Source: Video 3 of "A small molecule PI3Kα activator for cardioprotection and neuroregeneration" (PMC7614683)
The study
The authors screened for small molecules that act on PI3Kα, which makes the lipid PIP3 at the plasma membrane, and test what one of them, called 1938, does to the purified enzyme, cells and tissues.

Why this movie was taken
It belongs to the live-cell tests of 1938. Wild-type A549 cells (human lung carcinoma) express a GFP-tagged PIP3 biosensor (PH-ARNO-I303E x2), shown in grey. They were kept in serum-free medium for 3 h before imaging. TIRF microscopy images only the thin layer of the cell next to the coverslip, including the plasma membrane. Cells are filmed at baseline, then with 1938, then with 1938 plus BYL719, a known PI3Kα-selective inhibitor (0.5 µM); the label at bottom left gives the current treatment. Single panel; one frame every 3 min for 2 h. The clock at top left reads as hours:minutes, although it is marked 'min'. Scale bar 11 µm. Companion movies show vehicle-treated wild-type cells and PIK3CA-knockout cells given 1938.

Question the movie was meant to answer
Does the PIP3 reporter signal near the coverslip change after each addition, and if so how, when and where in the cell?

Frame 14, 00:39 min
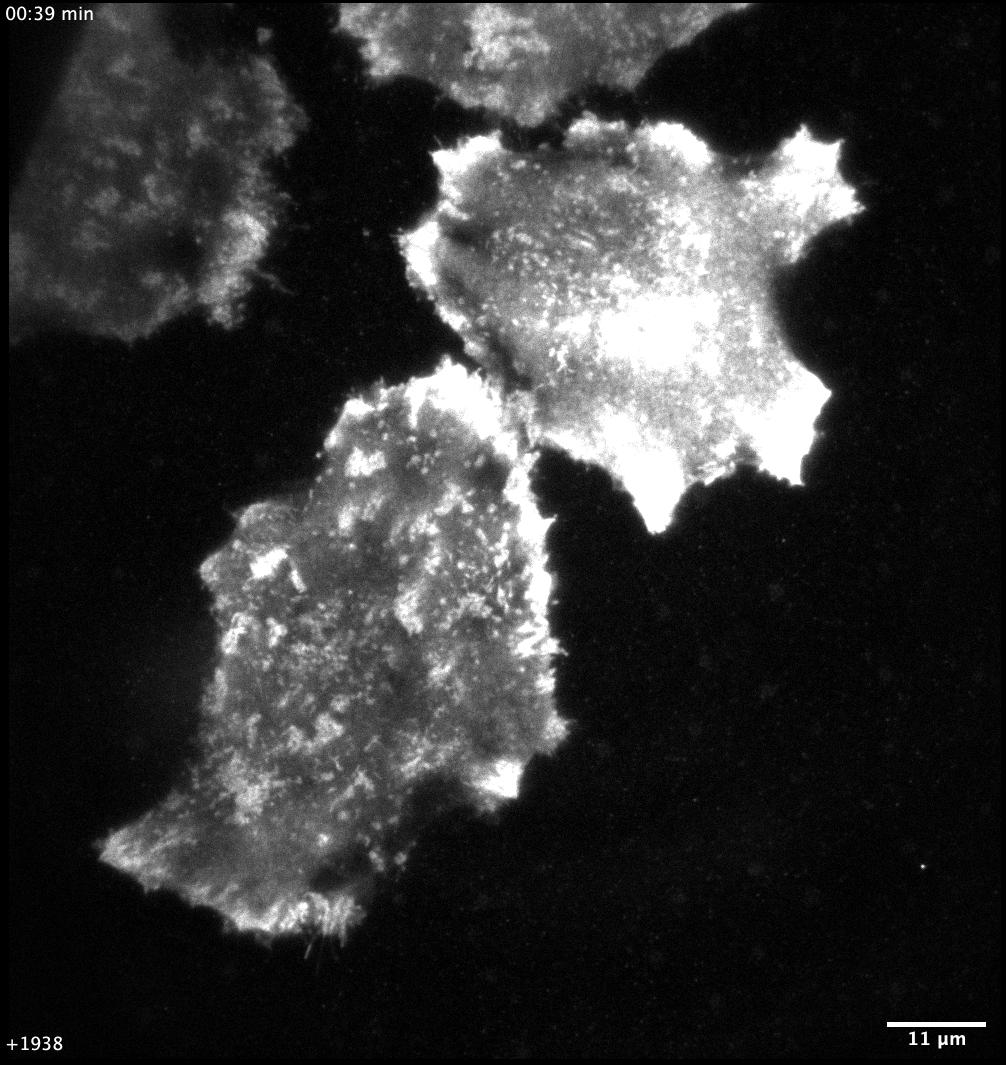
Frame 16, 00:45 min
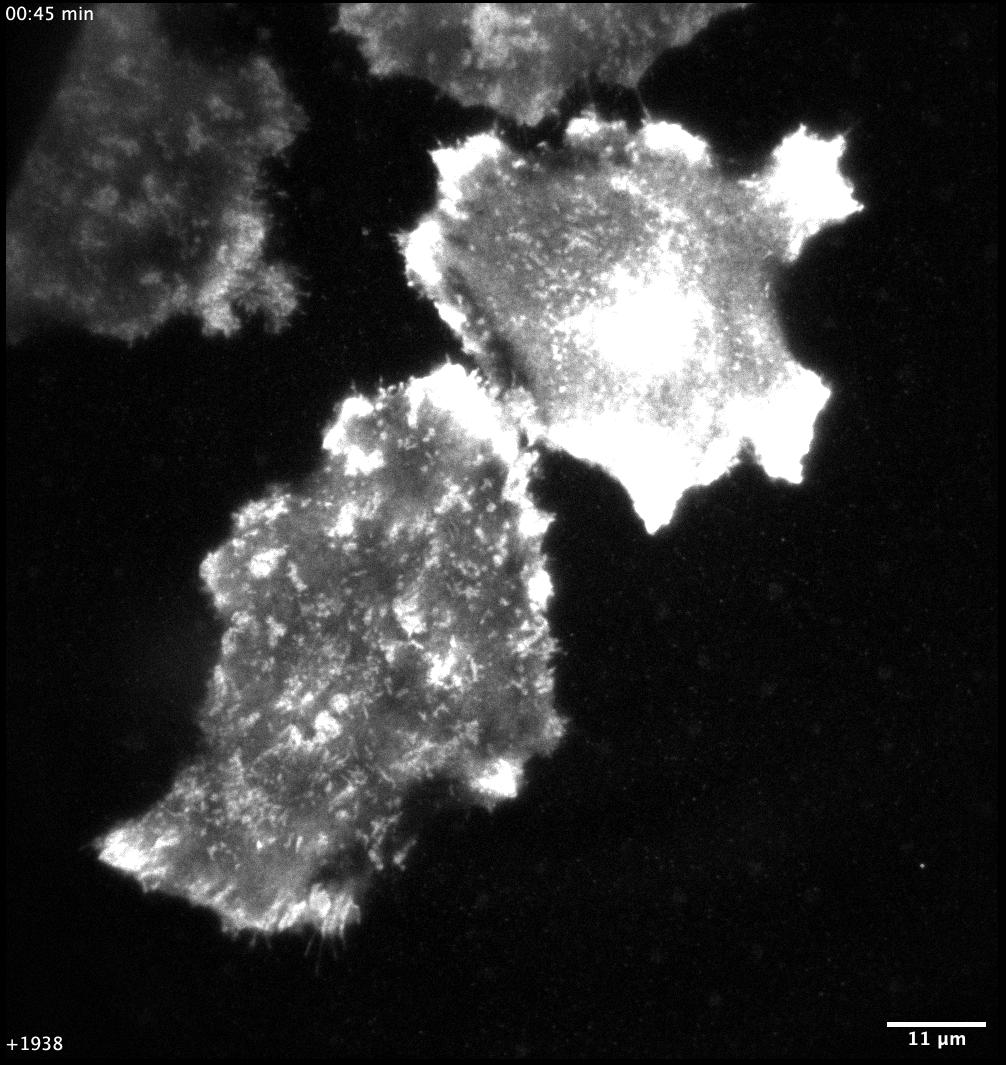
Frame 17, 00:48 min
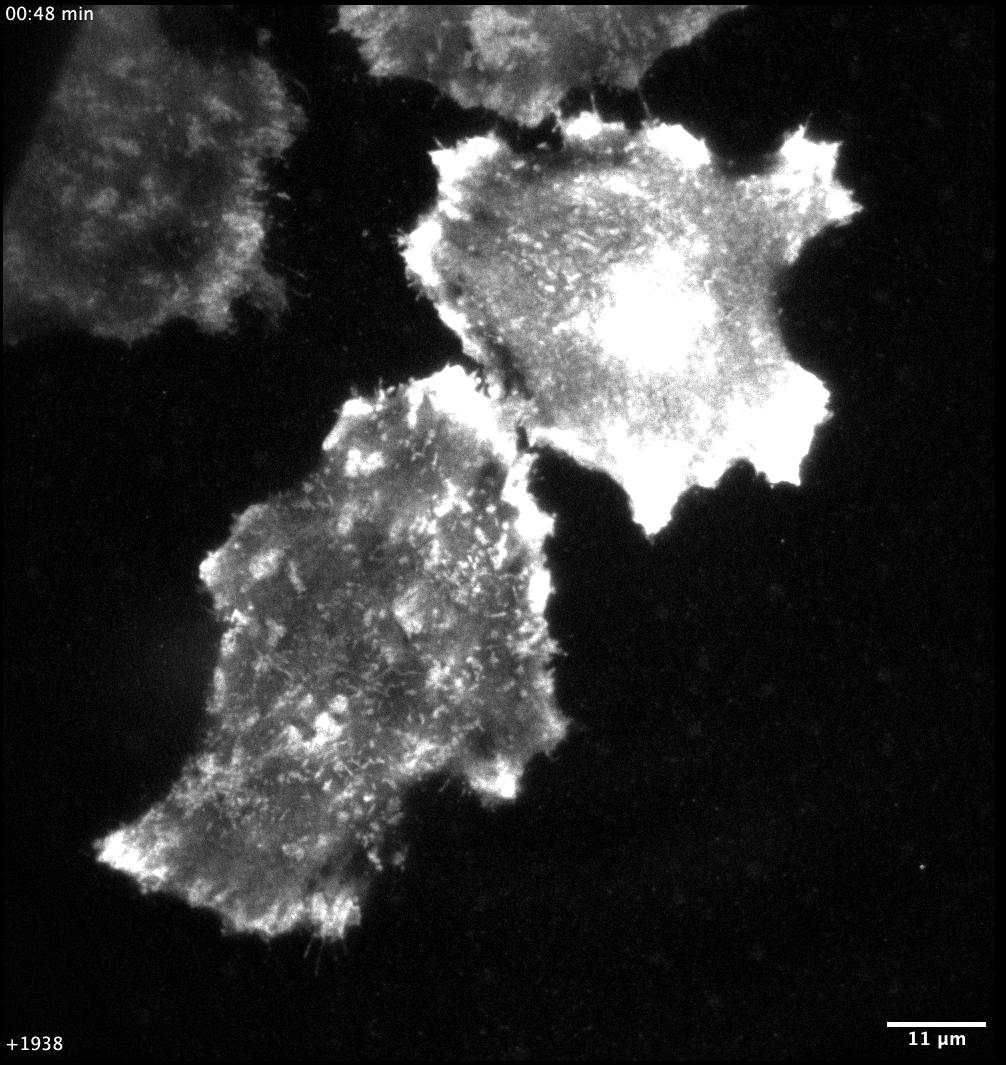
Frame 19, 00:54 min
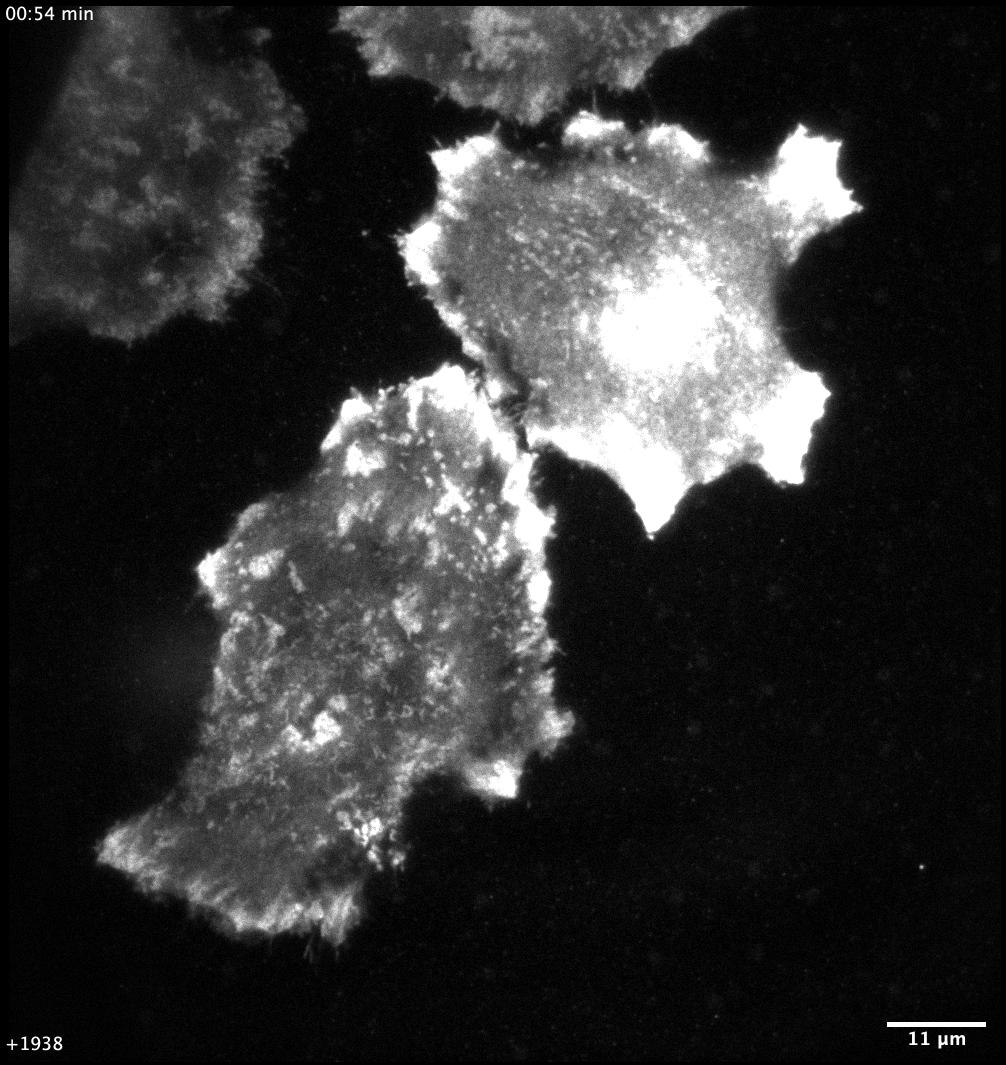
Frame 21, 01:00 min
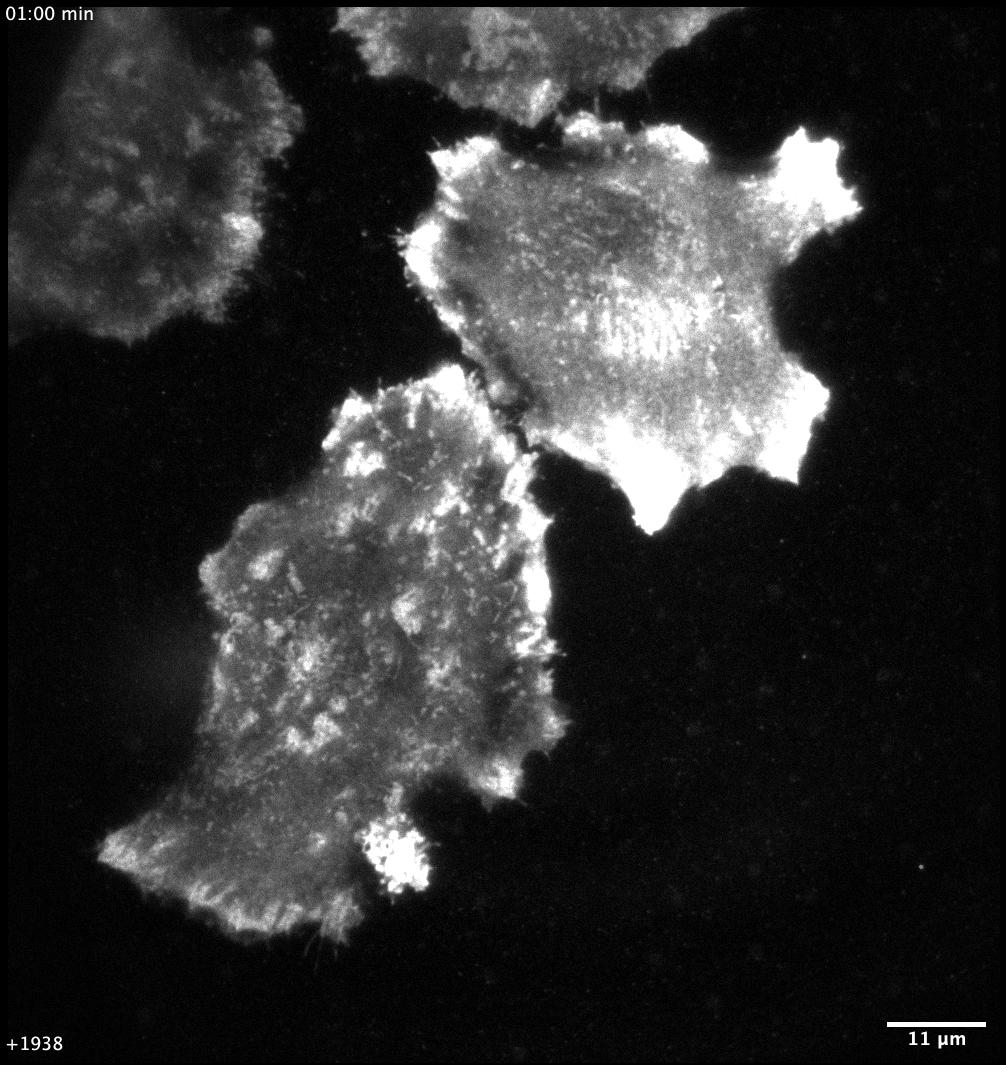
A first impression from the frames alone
A zone of fine PIP3-reporter speckles seems to wander across the base under 1938, and the first episode ends where the ruffle erupts. Seen: fine dots and short rods, distinct from the large fixed clusters, appear only with 1938. At about 00:39 to 00:42 they are dense near the tail-body junction, by 00:48 to 00:51 they are spread through the lower body, and at 00:54 they are gathered at the notch where a lobe erupts by 01:00. From about 01:03 to 01:12 a second speckled zone seems to shift from the free-flank side of the mid-body toward the neighbour-facing side. They are absent at baseline and after BYL719. Known: PI3K-linked ventral waves of actin and PIP3 occur in several other cell types. Inference: direct activation of PI3Kα may put the basal cortex into an excitable, wave-like state, with a ruffle forming when a wave meets the edge. Independent speckles switching on in turn would look similar at 3-min sampling, so the link is tentative.

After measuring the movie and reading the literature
Drug-activated PI3Kα makes cell-base PIP3 reporter flicker in patches
In the two lung cancer cells that could be measured separately, switching on PI3Kα with a drug about tripled short-lived bright speckles of a PIP3 reporter on the underside; in one of them a patch flared and faded shortly before a nearby ruffle, but travel from the patch to the ruffle was not shown.

The wandering is not demonstrated. There is one candidate event, in one cell. A blind search over origins, directions and speeds does pick it, at 0.6-1 µm/min from the tail-body junction toward the notch side, and it beats shuffled frames (p = 0.015). It does not beat random patches with the same size and persistence (p = 0.21). The search is blunt: it found planted moving spots in 6 of 8 trials at 3 SD, but 1 of 8 at 2 SD, so a weak wave could be missed. The whole-cell correlation has no outward peak. The second episode has no support (p = 0.92), and the hand-drawn path test also fired at baseline.

The speckles themselves are real and depend on the drug. In 2 of 2 cells that could be measured separately, transient dots and short rods rise about threefold under 1938 and fall back with BYL719. The size of the rise depends on the threshold, from about 1.8-fold to 7-8-fold. The vehicle movie shows no such rise. The knockout movie shows none either, but is so dim that it is a weak control. The speckles turn over within one 3-min interval, so only dense zones, not individual speckles, can be compared between frames.

What happened at the junction is nevertheless worth recording. Its raw brightness jumps at frames 14-16, then drops by frame 20 below its starting level relative to the cell. Speckles then flank a dimmer centre, and a lobe erupts at the notch by frame 21. A self-amplifying, self-limiting signal would look like this. So would patches that switch on in turn. The notch had spots at baseline and was more active from the first drug frame; other zones were active at the same time; and the radial profile does not move outward steadily. Of two lobes in the movie, one had a visible zone before it. Of two junction brightenings, the later one weaker and shared with its surroundings, one was followed by a lobe. That is too little to tie zone to ruffle.

Whether each speckle is local PIP3, a membrane fold or a vesicle is untested, because no membrane or actin marker was imaged. The paper shows only whole-cell curves and stills. Ventral moving spots and waves that depend on PI3K are known in human cells, and expanding ventral rosettes in carcinoma cells. What remains new is narrow: direct PI3Kα activation brings on patchy basal PIP3-reporter bursts. Imaging every 2-5 s with actin and membrane markers would decide.

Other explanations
1. Independent patches switching on in turn. For: p = 0.21, several zones at once, notch active from f11, 1 of 2 lobes without a preceding zone. Against: junction-to-notch order and dimmer centre. About 0.65 for episode 1; favoured for episode 2.
2. Membrane folds or local height above the glass. For: no membrane marker; local height changes are not excluded by steady neighbours. Against: needs 1938, gone with BYL719, absent with vehicle, although drug-induced ruffling would share those dependences. About 0.25 as main cause of the local pattern.
3. PIP3-positive vesicles near the base. For: dots and short curved rods, turnover within 3 min. Against: nothing measured excludes it; the grey rise in the patch includes the speckles themselves. About 0.15.
4. Old structures merely becoming visible. Against: detection is scaled to local brightness and the speckles are transient. About 0.05.
5. Drift, saturation or file artefact. Frames registered; 1-3% of pixels in the lower-cell crop saturate under 1938, mainly visible at edges and lobe; junction disc mean is 142 of 255. About 0.02.
(Rivals 1-3 are not mutually exclusive.)

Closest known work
Nearest, opened: PMC3206032, ventral F-actin waves in U2OS and other mammalian cells by TIRF: moving spots and wavefronts, 1.61±1.06 µm/min; related integrin waves reduced by the PI3K inhibitor LY294002. Same: ventral, transient spots, PI3K-dependent. Differs: actin and integrin not PIP3, spontaneous, travel proven by kymograph.
Opened: PMC4370635, MDA-MB-231 ventral rosettes with hyperactive ARF6 or EGF; the ARF6 ones expand as waves and often merge with the cell edge. Differs: ARF6/Rac1 actin rosettes, no direct PI3K activation.
Opened: PMC7614683, the source, whole-cell PIP3 only.
Not opened, search text only: PMC3737352 (optogenetic PI3K in neurons, PIP3 in actin waves), PMC6413885 and PMC6220176 (excitable networks and protrusions).
Left as new: patchy, transient basal PIP3-reporter speckles induced by a direct PI3Kα activator, in 2 cells of one movie. The search for 1938 with PIP3 imaging found no other report.

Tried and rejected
Hand-drawn kymographs: a diagonal by eye on path A, but a baseline window also passed and opposite directions passed in some windows. Ring scan: found the junction among its top sites, p = 0.03 over f11-30, 0.30 over f11-20. Space-time correlation: no moving peak. First path search: above all 12 shuffles, below the highest persistent-patch surrogate; repeated with 455 of each. Time reversal gives the same score by construction, so it says nothing. First correlation run printed nothing and was rerun. Upper cell not analysed alone: clipped.

